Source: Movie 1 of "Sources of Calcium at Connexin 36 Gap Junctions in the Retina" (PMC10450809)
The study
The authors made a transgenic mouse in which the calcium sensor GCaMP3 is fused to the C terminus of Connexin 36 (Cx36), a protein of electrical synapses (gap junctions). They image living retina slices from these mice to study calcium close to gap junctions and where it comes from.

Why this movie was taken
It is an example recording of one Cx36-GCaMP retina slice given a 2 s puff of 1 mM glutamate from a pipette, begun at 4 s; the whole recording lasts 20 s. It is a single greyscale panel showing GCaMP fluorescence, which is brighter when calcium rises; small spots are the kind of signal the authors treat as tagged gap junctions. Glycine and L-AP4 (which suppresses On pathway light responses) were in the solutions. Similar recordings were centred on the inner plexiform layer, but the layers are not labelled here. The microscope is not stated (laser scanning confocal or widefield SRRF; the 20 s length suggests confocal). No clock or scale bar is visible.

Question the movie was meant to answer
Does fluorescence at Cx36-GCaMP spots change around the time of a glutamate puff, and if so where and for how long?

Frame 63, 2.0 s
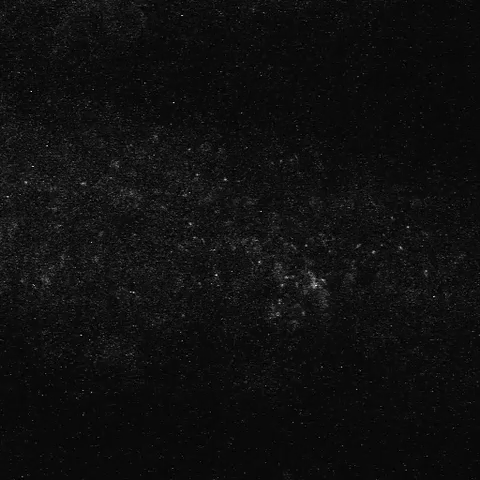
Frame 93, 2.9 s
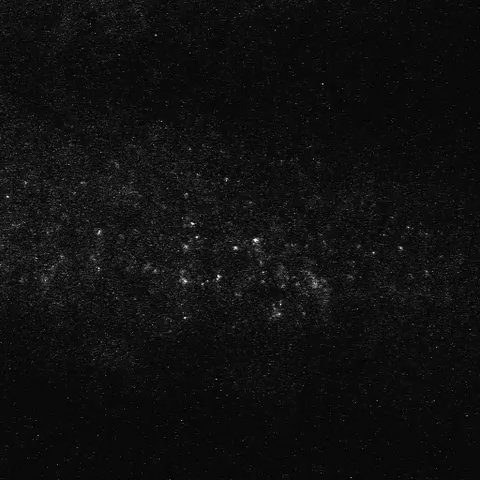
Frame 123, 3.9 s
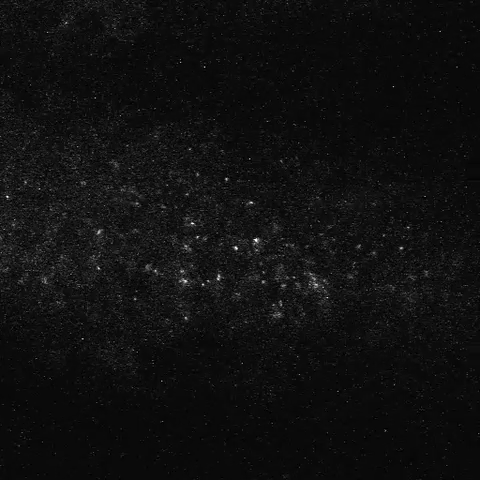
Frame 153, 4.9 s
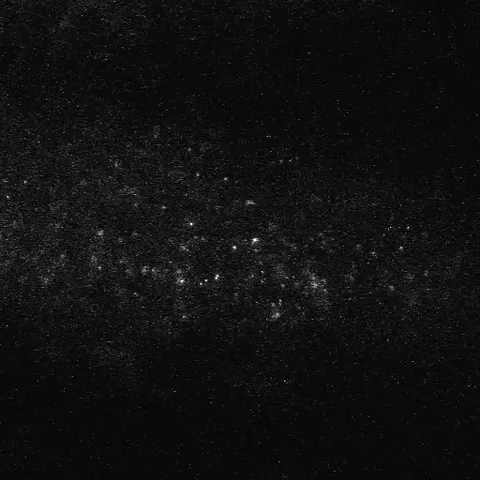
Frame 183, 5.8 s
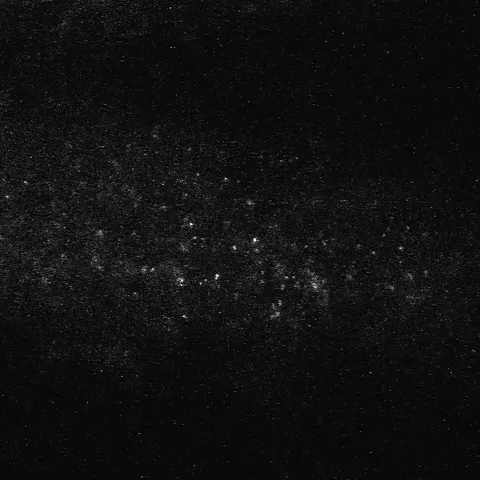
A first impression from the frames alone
The calcium response is confined to one stratum and keeps its border for many seconds. Seen: puncta and haze in one stratum brighten within one update (36% relative to the other stratum, about 40% at peak in the notes). The neighbouring stratum stays level and the border does not blur. Known: the inner plexiform layer is laminated, and AII-AII and AII-On cone bipolar Cx36 junctions lie mostly in its On part. L-AP4 hyperpolarizes On bipolar cells through mGluR6. Inference: the border could mark a sublamina whose processes carry suitable glutamate receptors, one cell's arbor, or simply the reach of the puff. A border that tracks the lamination would be the more interesting biology, because glutamate diffusing for seconds should blur a purely pipette-defined edge.

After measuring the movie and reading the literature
Glutamate lights up one retinal layer only
In the single slice filmed, after a puff of glutamate 30 of 51 tagged electrical-synapse spots in the lower-left part of the labelled band brightened but only 1 of 25 just above did, across a roughly one-micrometre edge that stayed put; whether that edge is a true retinal layer or the reach of the puff was not tested.

The retina's inner plexiform layer is stacked into strata that house different cells' processes. In this one slice the glutamate response has a depth boundary, but its cause is untested: there is no second movie, no plume map, no depth marker and no layer labels. The one test the file allows, whether the edge follows the lamination, was not passed cleanly.

What is seen. At frame 93 the lower stratum of the left half brightens and stays bright; the stratum above, no dimmer at rest, does not. The lower zone rises by 28-39% of baseline, the upper by -3 to 0%. Of junction-like puncta, 30 of 51 respond below the edge and 1 of 25 above; choosing puncta only from pre-response frames gives 12 of 49 against 1 of 32. Averaged haze climbs within about 10 px, roughly 1 um, and the half-height row stays at 203-207 in 12 of 12 updates. Codec blocks, saturation, bleaching and scan timing do not account for it. Small puff-time movement largely reverses while the response persists.

Corrections. The response does not simply end short of the cluster. The cluster is silent (1 of 29 puncta), yet beyond it the lower haze rises weakly and late: 17% of its peak at frame 93, when the left is at 85%. There too the upper part does not rise. Sideways extension without a rise above favours a stratum of responsive processes.

Against that reading: on the left the edge is as well fitted by a flat line as by the lamina's slope, and on the right it lies 20-56 px deeper than the label's shift predicts. It drops abruptly near x240. Almost half the puncta in the zone fail threshold. A steady flow edge from an unseen pipette, or one cell's arbor, remains possible.

The paper shows this field in Fig. 2A and reports 18 of 34 spots responding, without saying where; Figs 1, 3 and 4 do not map responses by depth. It warns that AII cells may lack the sensor, so the AII and On bipolar reading is unsupported, and On or Off cannot be assigned.

Depth-segregated light-driven glutamate signals are known, as are NMDA receptors sharing a sublamina with AII junctions. I found no depth-limited calcium at Cx36 junctions to applied glutamate.

Verdict: the observation is real in this recording; a laminar cause leads narrowly and is unproven. Dye in the puff, a moved pipette and a ChAT marker would decide it.

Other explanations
1. Reach or flow of the puff (32%). FOR: pipette and plume not shown; left responds before right; the right edge does not sit where the lamina predicts; Fig. 2E shows a jet with a definite edge, in the chamber rather than in tissue. AGAINST: a freely diffusing edge should blur, but the half-height row stays in 203-207 for over ten file seconds. A steady flow edge is not excluded.
2. One cell's arbor or local field (20%). FOR: strong part about 25 by 12 um, with the cluster beside it silent; abrupt drop near x240. AGAINST: weaker response resumes beyond the cluster, though that could be a second cell.
3. Movement or focus shift from the puff (5%). FOR: whole-frame offset up to 0.7 px at frames 93-145; local offsets to 1.8 px in the responding area at frame 93, and 0.5 px still present in the right window at frame 305. AGAINST: left lower windows are back to 0.0-0.2 px by frame 305 while the response persists.
4. Scan or codec artefact (3%). FOR: the left edge is parallel to image rows within error. AGAINST: recurs in separately coded refreshes; no 8-px period; right edge about 60 px lower.

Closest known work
Nearest opened: PMC10450809 (source; same recording). It reports responders and non-responders (18 of 34); left as new is only their arrangement by depth in this slice and the flat upper haze.
PMC7168262 (opened, passages): the same sensor in cultured cells responds to glutamate through NMDA receptors; no layered tissue.
PMC7064538 (opened, passages): light-evoked glutamate release across the depth of mouse IPL, On inner and Off outer. Depth-segregated signals are therefore known; it differs in being light-driven release, not calcium at Cx36 after applied glutamate.
PMC12871922 (opened, passages): extrasynaptic NMDA receptors on ganglion cell dendrites lie in the same sublamina as AII electrical synapses; GluN2B colocalises with Cx36 on AII arboreal dendrites. A possible receptor basis; no calcium map found in the passages read.
PMC6591202, PMC6489437 (search abstracts only, not opened): Cx36 layer anatomy.
Nine searches of titles and abstracts of open papers found no depth-limited calcium at Cx36 junctions after applied glutamate.

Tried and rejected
- Edge tracking the lamination: tested and not established.
- Codec-block edge: no 8-px period; recurs in independent refreshes.
- Bleaching or global focus change: upper stratum and background flat to frame 433; later frames discarded.
- Raster-timing edge: it persists in later updates.
- Saturation: at most 7 pixels at or above 250.
- A fixed border width per update: too noisy.
- A complete sideways border at the cluster: rejected.
- First local-registration script failed, rerun.
- Onset finer than one update: updates come every 24 and 30 file frames.

